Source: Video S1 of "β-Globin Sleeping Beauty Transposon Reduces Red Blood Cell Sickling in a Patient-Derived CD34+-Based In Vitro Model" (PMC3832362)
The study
The authors take CD34+ bone marrow cells from a patient with sickle cell anemia (homozygous βS/βS, "SS"), deliver a globin gene with the Sleeping Beauty transposon by nucleofection, grow the cells for 21 days into mature, mostly enucleated cultured red blood cells (cRBCs), and test how these respond to deoxygenation.

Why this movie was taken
It is the SS control, mock-nucleofected and without the added globin gene, for comparison with treated cells. One volume of 2% sodium metabisulfite (MBS), a chemical that removes oxygen, was added to live cRBCs in a 35 mm dish at room temperature in air. Single greyscale transmitted-light field, no fluorescent marker; Olympus IX70, 300X magnification in the paper, no scale bar. Acquired at 4 frames per second; the clip is cropped, decolorized, compressed and run at 12X speed. It spans 4 to 12 min after MBS, so each distinct image is roughly 1.8 s apart (estimated from the file). No clock is printed.

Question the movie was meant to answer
Does the morphology of individual control cells change after MBS, and if so when, how quickly, and in what proportion of cells?

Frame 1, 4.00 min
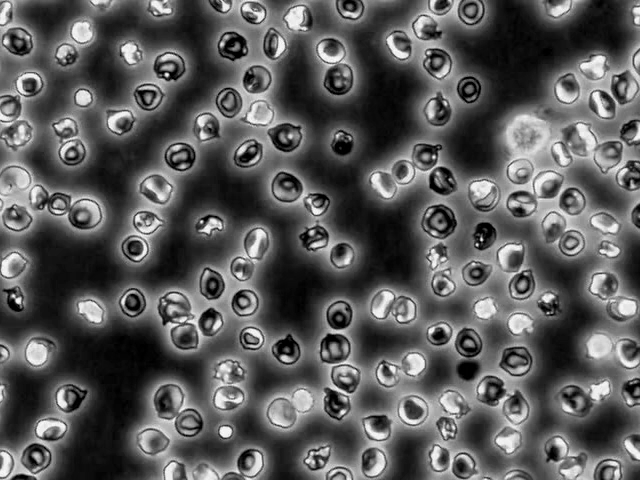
These are red cells grown in culture from a sickle cell patient's marrow progenitors. Most have expelled their nuclei, leaving a flexible membrane and spectrin skeleton around a concentrated haemoglobin solution. Normally that solution stays fluid, so the cell can deform and recover. In HbS, valine replaces glutamate at β6. When oxygen leaves, the tetramer shifts to its T state and this valine can dock into a hydrophobic pocket on a neighbouring tetramer, building stiff fibres. From other work, fibre nucleation follows a delay that depends very steeply on HbS concentration and is lengthened by HbF, so each cell should have its own onset time. Metabisulfite is now consuming the oxygen, and with no added globin these cells show the unprotected response.

At 4 min the population is mixed. Many cells keep smooth, round or oval outlines, often with a central dimple, so no fibres are visibly distorting their membranes. Others already carry a single point or angular corners, and a minority are ragged or spiky. The points could be early polymer pushing on the membrane, but crenation, culture damage or incomplete reticulocyte remodelling could also produce irregular shapes. Without a frame before metabisulfite, only changes within individual cells from here on can separate these.

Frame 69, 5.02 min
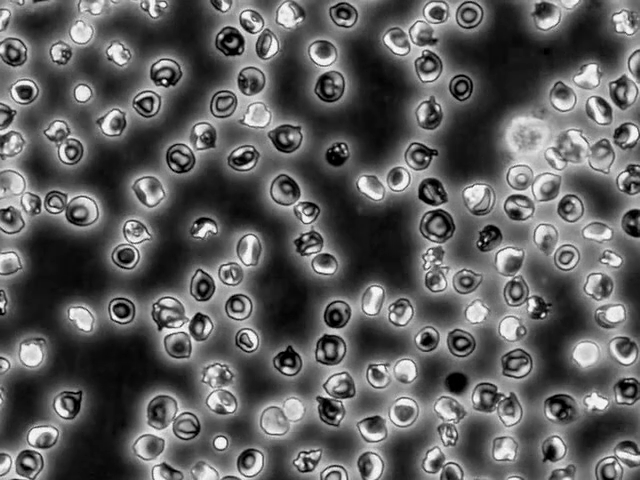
None of the cells that can be followed crosses into gross distortion during this minute. Many smooth discs keep their rims and central dimples while drifting, so any HbS polymer inside them is not yet enough to reshape the membrane. Metabisulfite is probably still lowering oxygen, with these cells in their delay period, though a smooth outline cannot exclude sparse fibres.

Small changes of outline do occur. An oblong cell near the centre sharpens and softens its corners, and a cell at the left margin that already carried one corner at 4 min looks squarer while the same corner stays. Growing fibres could push the spectrin-supported membrane this way, but both changes are slow and slight and fit tumbling at least as well, so neither is a convincing onset. A bright cell with a notched edge becomes a round body with a small knob by about 4.6 min and keeps it, suggesting a membrane bleb or vesicle, or simply rotation, rather than fibre extension.

Several cells already pointed at 4 min keep their points, consistent with rigid polymer but equally with pre-existing deformity.

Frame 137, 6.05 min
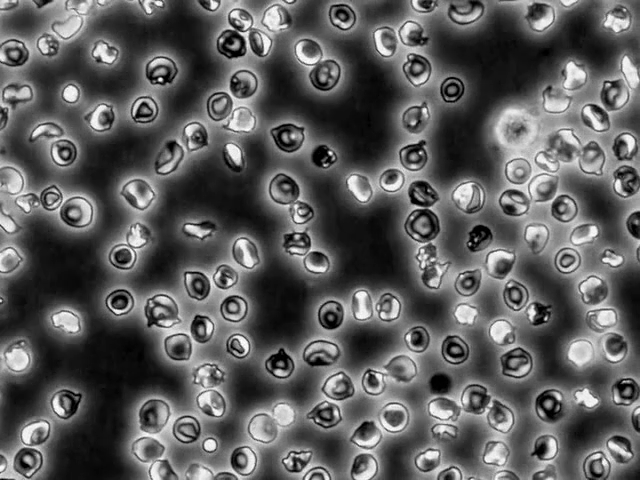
Individual cells are now leaving their delay period one by one, and each changes abruptly: about a dozen of some 130 followed convert in this minute. The first is a disc with a small point at the left margin, stretched out between 5.34 and 5.43 min. At the upper right, a rounded cell collapses into a notched half-moon at about 5.6. A smooth, dimpled disc at the left margin stays round until about 5.7 min, then is elongated and two-lobed within 10 s; below it, a ragged cell becomes a crescent over a similar step, and a squarish cell below centre becomes bean-shaped just before 6.05 min. This fits HbS polymerization: slow nucleation, then explosive growth as new fibres nucleate on existing ones, stretching the membrane faster than its elasticity can resist. The fibres themselves are not resolved, and some narrow profiles could be discs tipped on edge.

Another bright, round cell dims by 5.4 min, then keeps a point toward its neighbour. Flattening, haemoglobin loss or polymerization could explain this.

Many neighbours remain smooth and dimpled in the same medium, so onset probably depends on each cell's HbS and HbF content or local oxygen.

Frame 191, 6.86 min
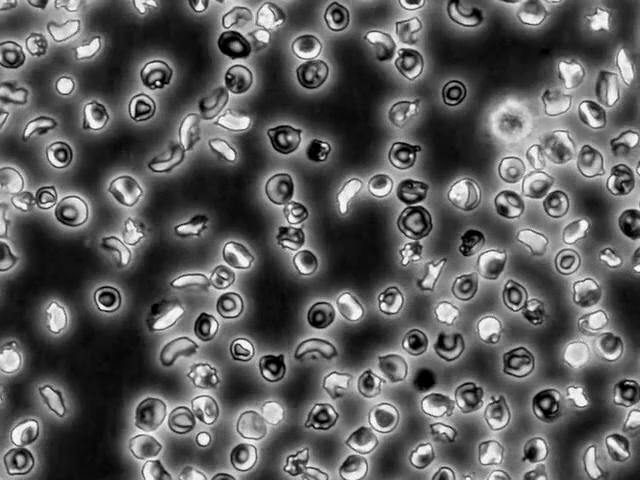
The population has entered its main wave of conversion: more cells change than in the previous minute, and each makes its large change in seconds after a long quiet period. Left of centre, a squarish disc becomes a curved, elongated cell by about 6.3 min; a nearby oval becomes a spindle between 6.45 and 6.59 min; and a dimpled disc above them cups, then becomes a crescent by 6.72 min. An oblong cell near the centre holds its outline until 6.72 min, then is long and bent 8 s later.

This staggered, abrupt onset fits HbS fibres multiplying autocatalytically, with aligned bundles probably stretching cells into spindles and crescents. Another cell below centre instead develops a deep notch, perhaps from several fibre domains or membrane collapse.

The bean-shaped cell noted at 6.05 min narrows into an arc and keeps it, making a passing tilt less likely and a stiffened interior more likely. Many discs still keep their dimples, so deoxygenation alone has not yet carried every cell past its delay.

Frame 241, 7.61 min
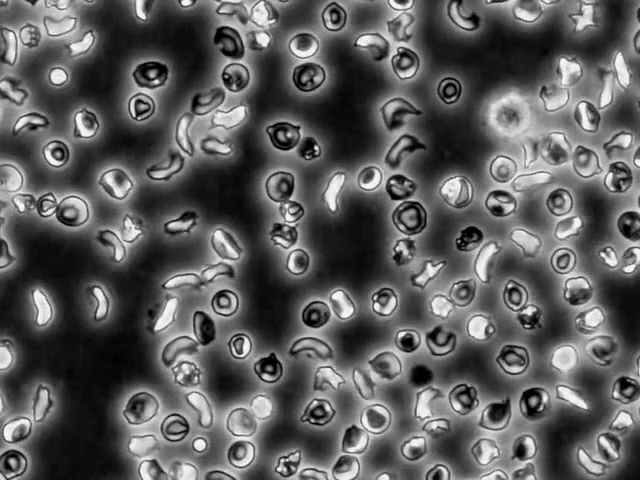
Conversion continues cell by cell, and one isolated, dimpled disc shows it in stages: round until 6.98 min, folded and cupped at 7.11, a crescent by 7.23, then holding that form. A quiet delay, a collapse within about 15 s and no recovery fit HbS fibres multiplying, then locking the cell's shape. The folded stage may be fibres overcoming the flexible disc, though part of it could be tipping.

Neighbours convert on their own schedules. In the upper central column, two neighbouring cells, each already carrying a small point or knob, draw out into hooked forms, the upper by 6.98 min and the lower by 7.11. In both, the hook extends from the old projection, perhaps because fibres push most easily into membrane that already protrudes. A dimpled cell near the lower cluster becomes a bent rod only at 7.49.

A ragged oval becomes a smooth, elongated cell by 6.98 min, and a small star-shaped cell a spindle by 7.49. Their irregular outlines were therefore probably not rigid polymer, but membrane deformity that later fibres stretched out.

Several discs still keep their dimples, so the delays remain widely spread.

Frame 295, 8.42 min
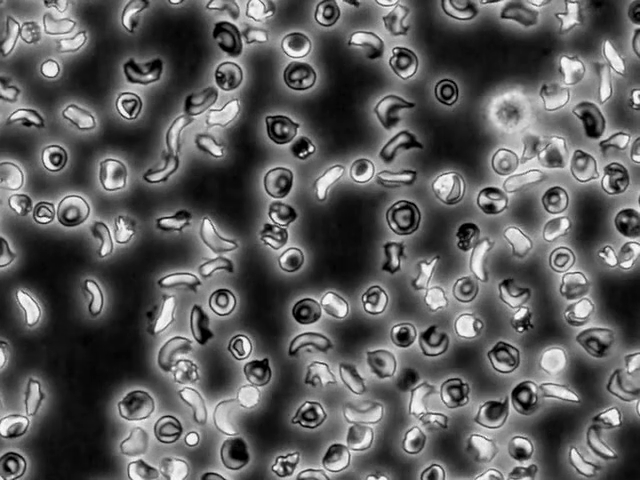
Cells continue to leave their delay separately, and none of the converted cells I can follow recovers, as expected if HbS fibres persist while metabisulfite keeps oxygen low. Below centre, a round, pale disc becomes a crescent between 7.74 and 7.88 min, then broadens slightly and holds. The bright, rounded cell touching it stays round, so local oxygen alone is unlikely to set onset; lower HbS concentration, more HbF or a more spherical shape could protect it.

A nearby dimpled disc changes in stages: oval at 7.88, a half-moon at 8.02, then a broader, blunt crescent. Its fibres probably bend the membrane first and extend along the cell later.

Shapes vary. By 7.74 a folded oval is a pointed crescent, and a knobby cell is a four-cornered rod, perhaps reflecting several fibre domains. To the right, a dimpled cell becomes a deeply notched cup only at 8.29. Many discs still resist. One opaque, featureless round body does not sickle; its margin blurs and shrinks by about 8.3 min while its core stays dark, more like movement out of focus than haemoglobin loss, and it may not be a living red cell.

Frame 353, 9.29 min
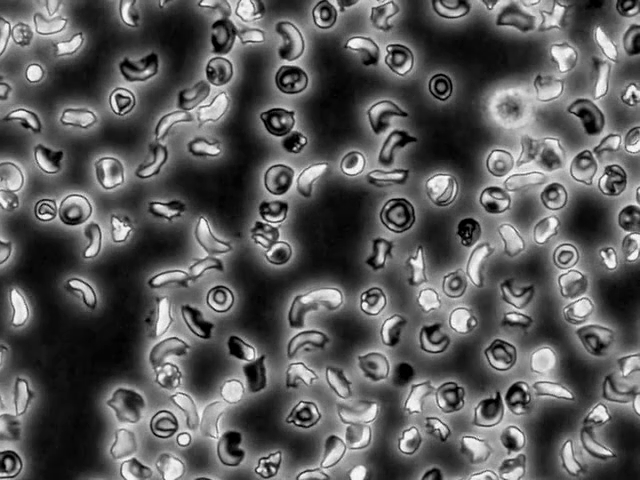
Conversion is still advancing cell by cell, with HbS fibres probably multiplying in discs that have resisted until now. Below centre, a dense disc stays round until 8.71 min and is a half-moon by 8.86. The oblong cell beside it lengthens from about 9.01, then bends and stretches further. These neighbours convert within about 15 s of each other after minutes of delay; this may be chance, but a shared local oxygen level cannot be excluded for this pair.

The resulting shapes differ. A bright disc at the top becomes oval by 8.57, then kidney-shaped; a dimpled disc at the left is a dark cup by 8.57; and a broad disc at the lower left becomes many-pointed by 8.86, while the dimpled disc it touched at the start stays unchanged. That contrast points to each cell's own HbS concentration or HbF content. Single aligned bundles could give curved cells, and several fibre domains the many-pointed one.

One round cell carrying a point keeps it until 9.14, then is block-like at 9.29, so a point alone did not mean the interior had locked. Earlier crescents persist, while several dimpled discs still resist.

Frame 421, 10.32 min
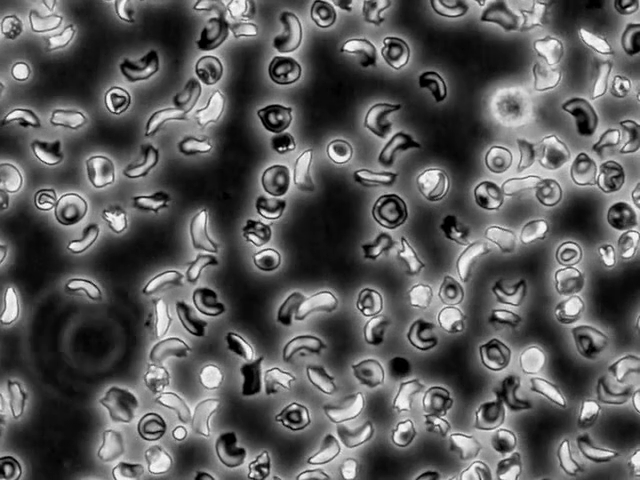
The slower discs are still leaving their delay, and the converted cells now behave as stiff bodies. Toward the left of centre, a dimpled disc untouched at 9.29 min becomes eye-shaped by 9.46, folds into a cup by 9.64, is notched by 9.80, and then holds as a blunt, curved cell. A small, isolated disc near the top takes the shorter route: round at 9.29, strongly narrowed by 9.46, then a crescent that persists. HbS fibres probably multiply in both, with the intermediates reflecting how the membrane yields; tipping may contribute to the first fold.

Two dark, lumpy cells become ragged instead, one at the lower right by 9.64 and one right of centre between 9.80 and 10.15. Several fibre domains could do this, but so could membrane collapse.

A four-cornered rod turns while keeping its corners, as a gelled interior would. Several smooth, dimpled discs remain, so resistance extends past 10 min; higher HbF or lower HbS concentration could explain it.

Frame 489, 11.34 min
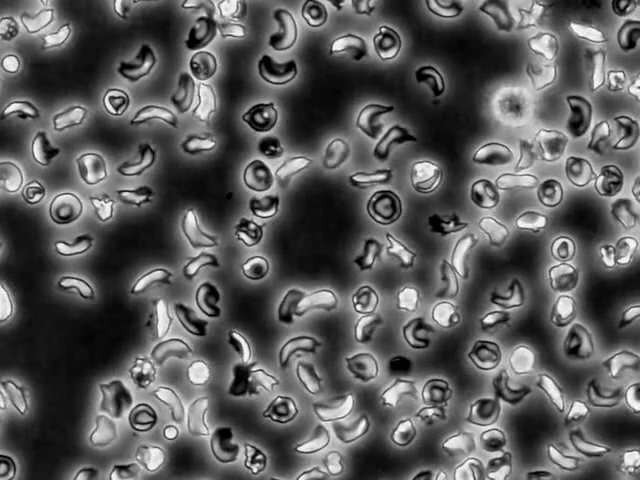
Most cells are already distorted, and conversion now continues as isolated late events among the remaining discs. In the upper central column, a dimpled disc darkens and folds by 10.66 min, then is a broad crescent by 10.83 and holds. Right of centre, another disc stays round until 10.66, then is half-moon-shaped by 10.83 while round cells close by do not follow. A diamond-shaped cell narrows into a curved sliver even sooner, between 10.48 and 10.66. After more than 10 min of delay the change itself still takes seconds, as expected if rare nucleation sets the wait and fibre branching sets the speed.

A small dimpled disc near the centre instead becomes a pale, smooth oval between 10.99 and 11.17; early polymerization, tilting or haemoglobin loss could explain it.

Left of centre, earlier crescents drift with their curvature almost unchanged, supporting gelled interiors. A few dimpled discs still resist, so a smooth outline at this time marks either a long delay or protection, probably by HbF or dilute HbS.

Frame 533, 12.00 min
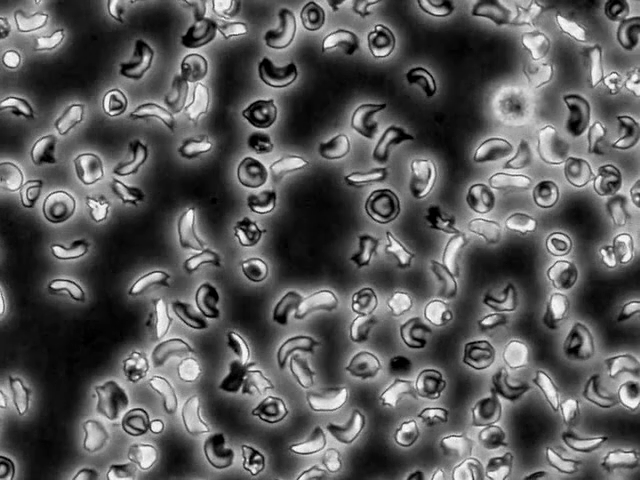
Late conversions are still occurring at the end of the record, so the delays extend to nearly 12 min. Right of the upper central column, a round cell with a bright, folded interior tapers by 11.44 min and is elongated by 11.56, then keeps that form. The pale oval near the centre stays smooth until 11.44, then becomes a blunt, pointed half-moon by 11.56. That second step favours early HbS polymerization over a passing tilt as the explanation for its earlier paling. A small dimpled cell at the left margin turns wedge-shaped between 11.74 and 11.83.

Toward the right, a broad, ragged cell loses its folds and becomes a smooth, blunt half-moon between about 11.6 and 11.9 min. Fibres could be stretching out its crumpled membrane, though this change is slower than most and it may partly be turning over.

Existing crescents keep their curvature, consistent with gelled interiors. Most cells now look distorted, though some were irregular at 4 min, so not all of this is sickling observed here. A few dimpled discs, including the large one at the left, remain unchanged; HbF or dilute HbS could protect them, or their delay may outlast the movie.

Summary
These cultured red cells carry HbS. Once metabisulfite removes oxygen, HbS tetramers can join into stiff fibres, and known kinetics predict a delay extremely sensitive to haemoglobin composition, followed by explosive growth as new fibres nucleate on old ones (PMC7334536). The cells behaved that way, although the fibres themselves were not resolved. At 4 min many were smooth, dimpled discs, while others were already pointed, ragged or angular. No followed cell converted before about 5.3 min. The first clear conversion came at about 5.4 min; the pace peaked between about 6 and 7.6 min, halved until about 9.3, then fell to a few per minute but continued nearly to 12 min. Discs folded, cupped, stretched or bent into crescents, spindles, notched cells and many-pointed forms, usually within about 5–30 s. Crescents that could be followed kept their curvature while drifting and did not recover, as expected of a gelled interior held without oxygen. The remaining discs were either protected, probably by HbF or dilute HbS, or still in their delay. In the companion movie of gene-treated cells, irregular cells are also present near 4 min, but few crescents are visible at about 8 min and many discs remain at 12, so metabisulfite alone does not produce this wave.

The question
Yes, individual control cells change shape after MBS. Onsets spread from about 5.4 min to the end, with a median near 7.1 min and the middle half between about 6.5 and 8.5 min: roughly 12 conversions per minute at 5–6 min, 27 at 6–7.6, 14 at 7.6–9.3 and 4 or fewer after that. About 90 of 134 followed cells, two-thirds, visibly converted. Most of the rest were irregular from the start, so only around one cell in seven is still a smooth disc or round at 12 min. This is a single reading by eye and some calls are ambiguous. The 4.00 and 6.05 min frames show mostly unconverted cells; 8.42 shows widespread crescents, and 10.32 and 12.00 show more. The movie answers whether, when and how quickly clearly, and proportion approximately: the first 4 min are missing, cells cross the field edges, and late conversions mean no final plateau is shown.

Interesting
1. Touching cells can have opposite fates. At the lower left, a broad disc becomes many-pointed by 8.86 min, while the dimpled disc it touched at 4 min is unchanged at 12. Across the field, near neighbours convert at times no more alike than random pairs, although there is a weak trend for cells toward the upper left to convert earlier. Intrinsic differences in HbS, HbF or cell shape probably matter more than local oxygen, with a small oxygen or metabisulfite gradient possible (fairly confident). Test by staining the tracked cells for HbF and measuring haemoglobin concentration by quantitative phase imaging.

2. Initial irregularity does not obviously predict conversion: roughly 70% of initially smooth and 60% of initially irregular cells converted. Some ragged cells become smooth spindles, whereas a pointed, dimpled cell in the upper central column and a polygonal cell at lower right keep much of their form throughout. Ragged membranes may often be culture damage, and the persistent corners either early gelation or fixed skeletal deformity (moderately confident). Test by filming before MBS, reoxygenating, and using polarization microscopy for fibres.

3. Two small, bright spheres, at the upper left and lower left, never change, and similar ones are present in the treated culture. They could be expelled nuclei or microspherocytes (identity uncertain), and the former should be excluded from counts, as should the opaque, featureless body below centre that stays dark throughout. Test with a live DNA dye plus glycophorin A staining.

